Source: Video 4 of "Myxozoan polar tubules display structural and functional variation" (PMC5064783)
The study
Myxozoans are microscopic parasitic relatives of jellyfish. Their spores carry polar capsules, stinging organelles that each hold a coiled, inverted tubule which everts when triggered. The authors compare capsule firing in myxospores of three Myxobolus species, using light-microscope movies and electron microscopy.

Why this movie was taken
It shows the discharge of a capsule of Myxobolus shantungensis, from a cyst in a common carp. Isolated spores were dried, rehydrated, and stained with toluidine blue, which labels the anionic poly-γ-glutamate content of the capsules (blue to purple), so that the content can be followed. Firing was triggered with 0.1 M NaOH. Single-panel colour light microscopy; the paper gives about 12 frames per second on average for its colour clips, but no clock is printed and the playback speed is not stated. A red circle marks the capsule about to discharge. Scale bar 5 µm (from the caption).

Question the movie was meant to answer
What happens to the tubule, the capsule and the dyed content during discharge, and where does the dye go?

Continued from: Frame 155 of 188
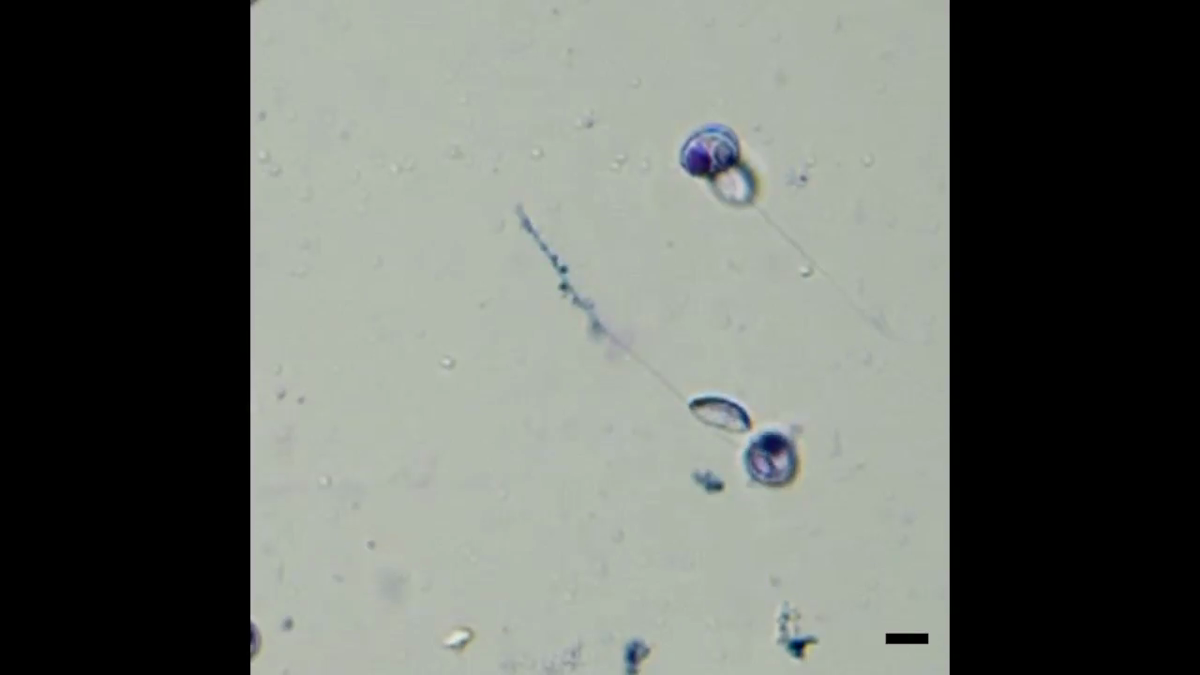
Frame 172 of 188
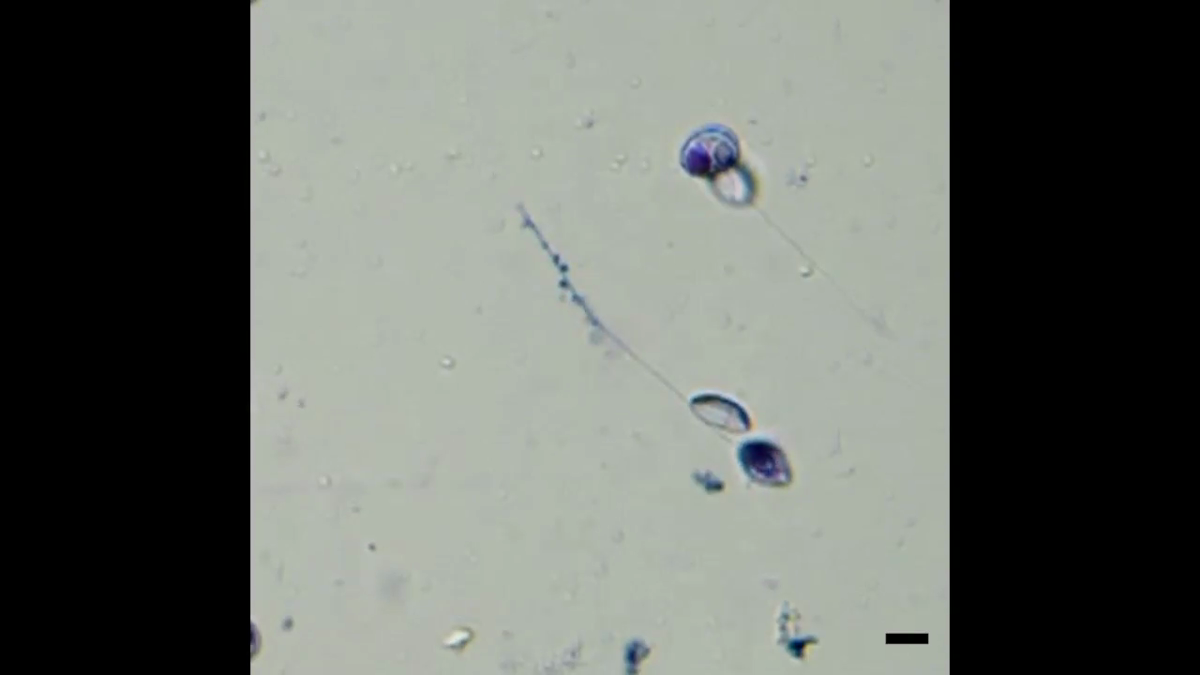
The discharged tubule stays at its recoiled length, and the place of the escaped matrix becomes clearer. The tip holds still and the span to the spore's centre stays a little over 40 µm, while the distal segment resolves as a thin, nearly continuous line carrying dark beads. Much of the lumpiness is therefore stained matrix clumped in or on a thin tubule rather than a thick, crumpled wall, although better focus also sharpens the line.

The droplet that first bulged out at mid-tubule now lies apart as a pale round spot beside the thread, and the haze next to it has nearly gone. A separate droplet is hard to explain as a kink, so at least some matrix has probably left through the tubule's side, then diluted or lost its dye. No plume leaves the tip.

The spore rolls early in the interval to its edge view, then rests. Its darker look is therefore probably the loaded capsule overlapping the emptied compartment, not refilling: its total stain rises little and stays well below the level before the recoil. The stained end faces the thread, as expected for two capsules sharing one pole.

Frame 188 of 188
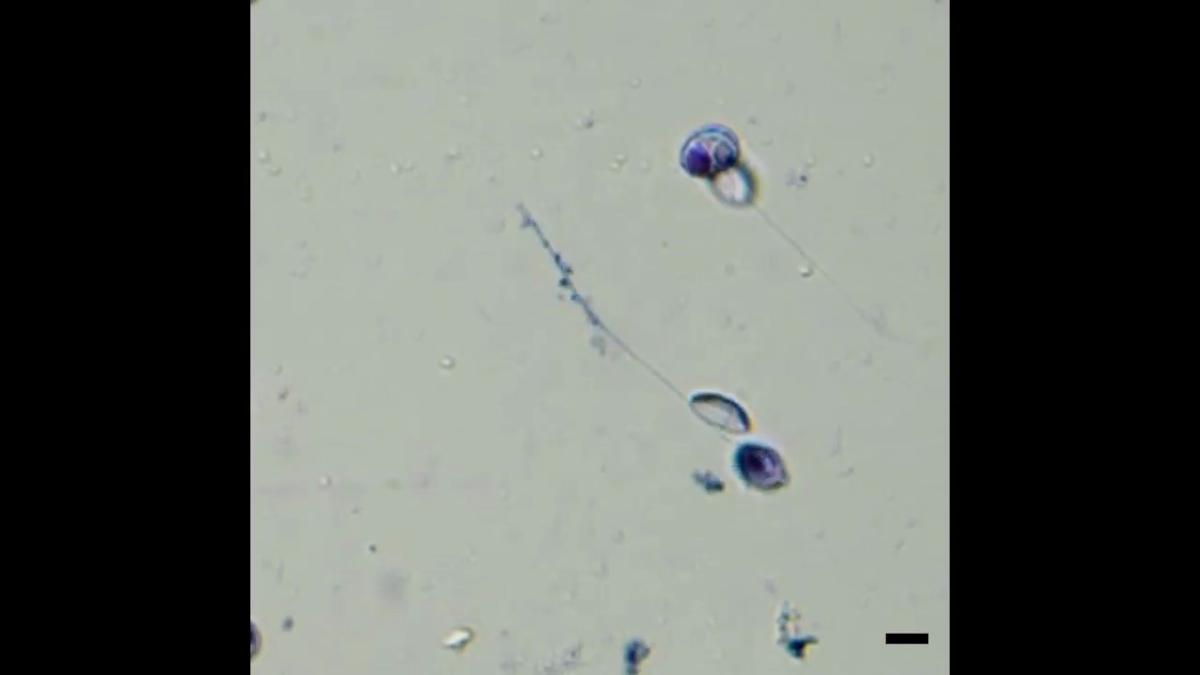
The tubule has reached a stable end state: it keeps its recoiled length of about half the maximum, and neither its tip nor its straight proximal part moves measurably. The spore rolls slightly and shifts about 0.7 µm without dragging the thread, so little tension probably remains between them. Its dark body is still there, consistent with the second capsule staying loaded to the end.

Dyed matrix remains along the distal half as beads. Several sit beside the line of the thread, as does the pale droplet from mid-tubule, which fits droplets exuded through the wall, though small kinks could account for some. The haze beside the thread shrinks a little more, as dilution would predict.

Overall, the movie fits a capsule that drives its tubule out in a burst, fills the far half with stained polyanion while the tubule stands extended, and then empties as the stretched wall recoils and matrix escapes through its sides. No jet leaves the tip at any stage.

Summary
Each Myxobolus polar capsule holds a tubule coiled and inverted inside a stretched wall. By analogy with cnidarian nematocysts, poly-γ-glutamate and its cations are thought to draw in water and build the pressure that turns the tubule inside out once the plug opens. No clock is printed, and the picture is frozen up to about frame 97, so I give frame numbers. The circled spore kept two stained capsules until frame 103. At 104 one had fired a nearly straight tubule about 70 µm long, displacing the spore about 7 µm, and by 108 the tubule reached about 80 µm. It held near that length to about 124 and crept back about 2 µm by 133, while its distal half grew darker and a bead appeared halfway along. From 133 to 143 it recoiled to about 40 µm, in roughly a third of a second if the clip plays at 12 pictures per second. Tip and spore converged while neighbours stayed still, as expected of an elastic thread. The spore lost about a third of its stain over the same frames. By 188 the tubule was stable, with dark beads along its distal half. One intensely stained body remained in the spore, probably the unfired capsule.

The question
The tubule's fate is clear: it everts in a burst (103 to 108), shortens to half its length (mainly 133 to 143) and stays connected to the spore (155 to 188). The capsule probably empties mostly during the recoil, not during eversion: the spore stays nearly as dark to 133, is about a third paler by 143, and at 148 to 155 shows a pale oval beside one dark body. Rolling and overlap make the amount approximate. The dye first fills the distal tubule, whose stain triples between 111 and 133 while the middle stretch darkens only slightly, so matrix moving outward explains it better than wall binding or focus. It then appears outside the thread, as a mid-tubule droplet (bead from 124, droplet from 135), a haze (from 137) and beads on either side. Escape through the side wall is the best reading. No plume leaves the tip. Other work agrees that some Myxobolus tubules contract and release content through lateral pores, and that described tips are sealed (PMC8684318).

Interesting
1. Using the mid-tubule droplet as a marker, the proximal half shortened by about 40% and the distal half by about 55%, the proximal half finishing first (by 137). Both halves recoil, so one elastic wall may be enough; the difference could reflect matrix that drains first near the capsule. The shortening is fairly certain, the comparison less so, because the droplet may have slid. Several attached beads as strain markers would test it.

2. Release coincides with recoil, so the contracting wall may squeeze matrix out through pores, or leakage may drop the pressure and let the wall shorten. The bead appears before the fast recoil, which favours leakage as the trigger, with low confidence. In the companion movie of M. klamathellus, release comes from the proximal half, whereas here it marks the middle and distal half, so pore position may differ between species. In Ceratonova shasta, with closed tubules, the dye enters the tubule but is not released (PMC5566210). Electron microscopy along the tubule, high-speed imaging and a milder trigger than NaOH would help.

3. One capsule probably fired while its partner in the same spore stayed loaded, and the neighbouring spore also looks half discharged. Capsules may have separate thresholds, keeping a second attachment attempt in reserve, or one may be less mature or less exposed to NaOH. My confidence is moderate; counting single and double discharges across graded NaOH doses and spore ages would test it.

